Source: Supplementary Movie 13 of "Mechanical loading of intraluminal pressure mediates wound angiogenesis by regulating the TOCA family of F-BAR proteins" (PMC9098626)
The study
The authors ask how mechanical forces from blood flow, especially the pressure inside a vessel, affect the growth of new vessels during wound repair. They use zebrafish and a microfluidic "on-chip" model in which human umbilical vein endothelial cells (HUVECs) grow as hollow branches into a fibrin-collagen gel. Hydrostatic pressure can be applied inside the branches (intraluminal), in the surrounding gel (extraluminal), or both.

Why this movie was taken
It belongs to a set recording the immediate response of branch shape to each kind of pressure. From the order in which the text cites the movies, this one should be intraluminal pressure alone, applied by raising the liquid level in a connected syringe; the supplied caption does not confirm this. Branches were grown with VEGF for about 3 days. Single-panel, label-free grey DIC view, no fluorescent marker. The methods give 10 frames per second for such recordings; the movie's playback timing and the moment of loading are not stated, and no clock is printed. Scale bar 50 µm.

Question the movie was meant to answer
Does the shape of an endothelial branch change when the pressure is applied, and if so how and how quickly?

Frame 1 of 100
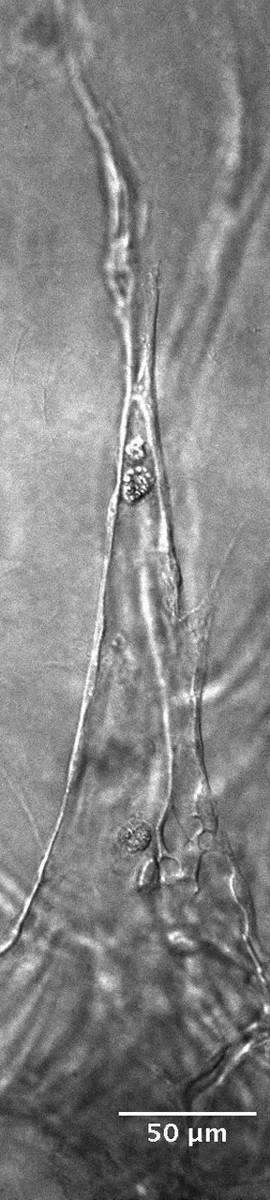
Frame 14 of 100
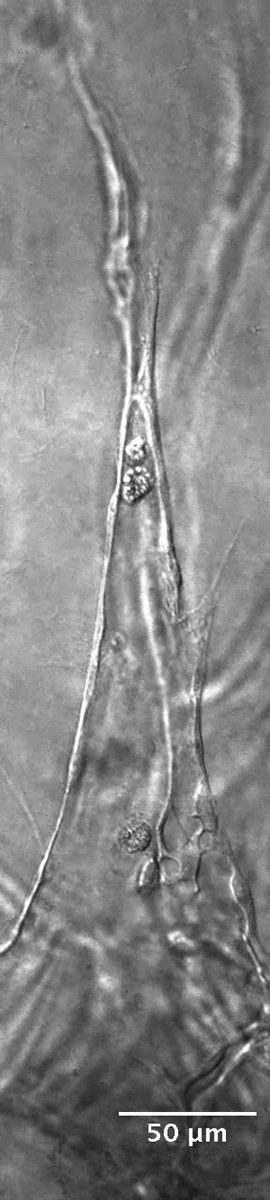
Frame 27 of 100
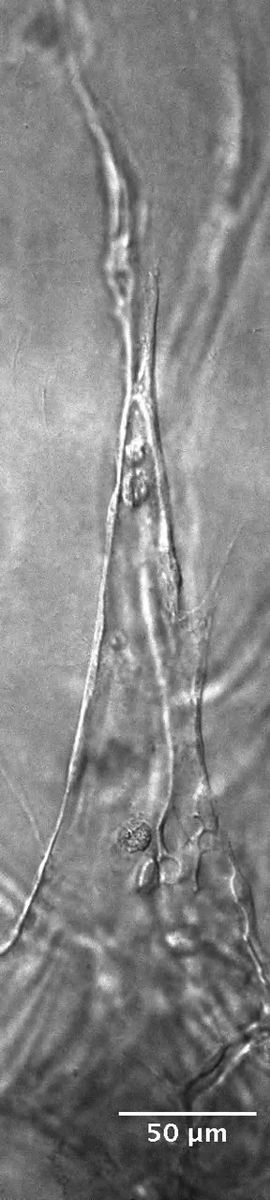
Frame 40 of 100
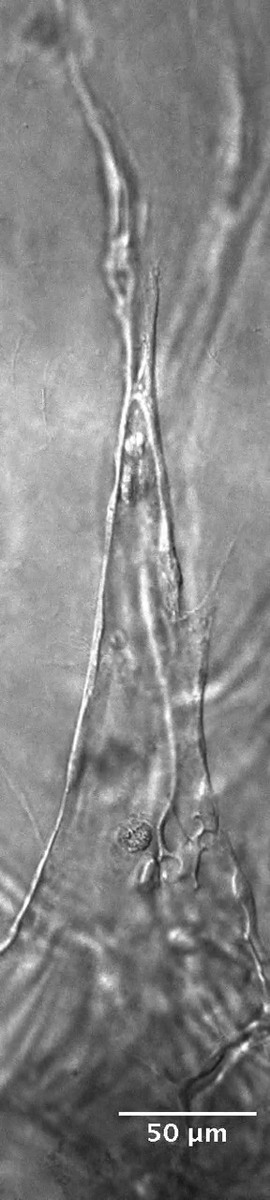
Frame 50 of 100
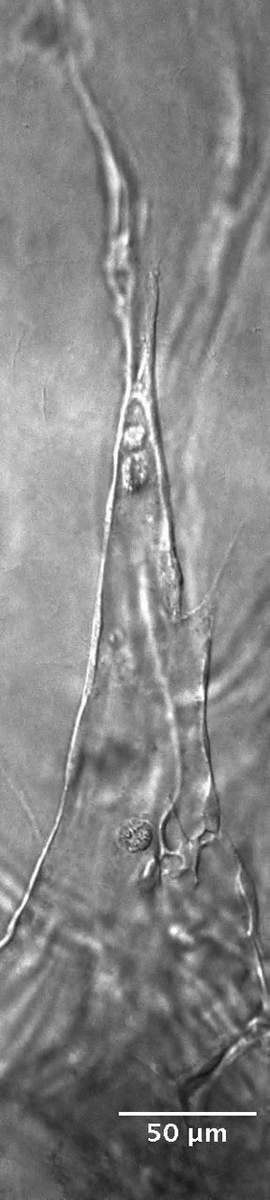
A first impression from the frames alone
A thick wall cell appears to flatten: its lumen-facing edge moves out further than its gel-facing edge. At the start this wall has two edges enclosing a lens-shaped thickening, probably a cell body. The inner bright edge blurs at about frames 43-49, and by frames 72-100 the two edges lie close together along a smooth bow. By eye the gap shrinks from several micrometres to perhaps half or less, so the inner edge has travelled further than the outer one. I infer that part of the lumen gain here comes from thinning or unbending of the cell and not only from displacing gel. Flattening within seconds would load the cell cortex and possibly the nucleus, a route to mechanosensing that outline measurements miss.

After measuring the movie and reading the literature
Vessel wall looks thinner when pressure rises
In one spot of one pressurised lab-grown vessel branch the wall seems to thin within seconds, but at its thickest point the inner edge splits into two lines that give opposite answers, and the paper already measured modest thinning of such cells in 3D.

The test this claim needs, wall thickness in 3D during loading, cannot be run on a single-plane DIC movie. No opened movie (0 of 4) repeats the event, and the other wall failed as an internal control. What follows concerns one wall site in one branch.

When pressure is applied inside the branch, the branch widens. At the thick part of its right basal wall, the strong inner bright line closes on the outer dark line. Shifting sampling rows with a bead on the wall, the gap narrows in 15 of 15 rows; at the thickest rows it falls from 5.6-6.0 to 2.5-3.0 um. At fixed rows it narrows in 13 of 15, with one row slightly wider and one unreadable. The far field moves under 2 px, so drift is not the cause.

The strong line may not be the same edge throughout. At about frames 44-52 the inner line splits, and a fainter line stays on the lumen side to the end. It is present late in 10 of 15 rows. Measured to it, the gap at the five thickest rows is wider in four and narrower in one. Local sharpness halves at frame 45 and then exceeds its starting value, while two distant structures change less. I infer that the wall moved through the focal plane, so a different contour became prominent. That is the refutation the first reader proposed, though it is not proved.

Two neighbouring rows show no second line early or late, and there the gap falls from 3.0 to 1.8-2.0 um. This favours some thinning, but tilt could also produce it, and the values are near the smallest line spacing seen. Outside pressure, combined pressure and release gave mixed band widths.

The biology was tested by the authors with a better method. Confocal 3D images of single labelled stalk cells before and just after inside pressure showed thickness falling from 11.5 to 10.7 um (n=6, p=0.0469), with the circumferential axis wider and length not significantly changed. With outside pressure as well, thickness did not change significantly. The paper's figure from this movie shows only expansion and enlarges the opposite wall. In what I read, it does not trace the two faces over the seconds of loading.

Verdict: the lines do approach each other, but whether the cell thins by the amount seen cannot be told. Modest thinning is about as likely as not (0.5), no thinning about 0.4, large flattening about 0.08. Cell identity, cause, and any load on cortex or nucleus are untested. The idea is already in the source paper.

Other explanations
(a) No thinning; tilt, rotation or rise brings contours at different depths into register: about 0.4. For: split line in the rows where the effect is largest, focus change, 6 um wall displacement. Against: narrowing at the two rows without a second line, which tilt could also produce. Deciding test, a z-stack, cannot be run.
(b) Large true flattening (about half) of one cell within seconds: about 0.08. For: strong line. Against: faint line; the paper's ratios of about 0.87-1.04; no membrane or nuclear label.
(c) Drift, codec or splice: about 0.02. Upper field moves under 2 px; kymographs are smooth across keyframes.

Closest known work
PMC9098626 (source, opened): same kind of device, cells and pressure; thinner, circumferentially wider stalk cells in 3D, n=6. Differs: before/after only, mean 7%, no two-edge time course. PMC8019357 (opened, passages): cyclic stretch of 3D endothelial microvessels, strain and nuclear re-orientation; no thickness result in passages read. PMC3410870 and PMC11297954 (search openings only): cell flattening in a dilating fly hindgut; hydrostatic pressure on endothelial monolayers. Left as new: only the unproven timing and relative motion of the two edges.

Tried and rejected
Corrected from my first draft: the bead slides 2.0 um along the wall, not 3.7; and a weak second line does reach y=905, so only y=915-920 are free of it throughout. Left wall as internal control: failed, lines ran to the window edge and could not be paired. Whole-field drift and splice: not the cause. Movies 14-16 as reversal tests: mixed widths, focus jumps, bands that look saturated. Movie 19 as repeat: starts after loading. Four literature searches (22, 23, 24, 27).

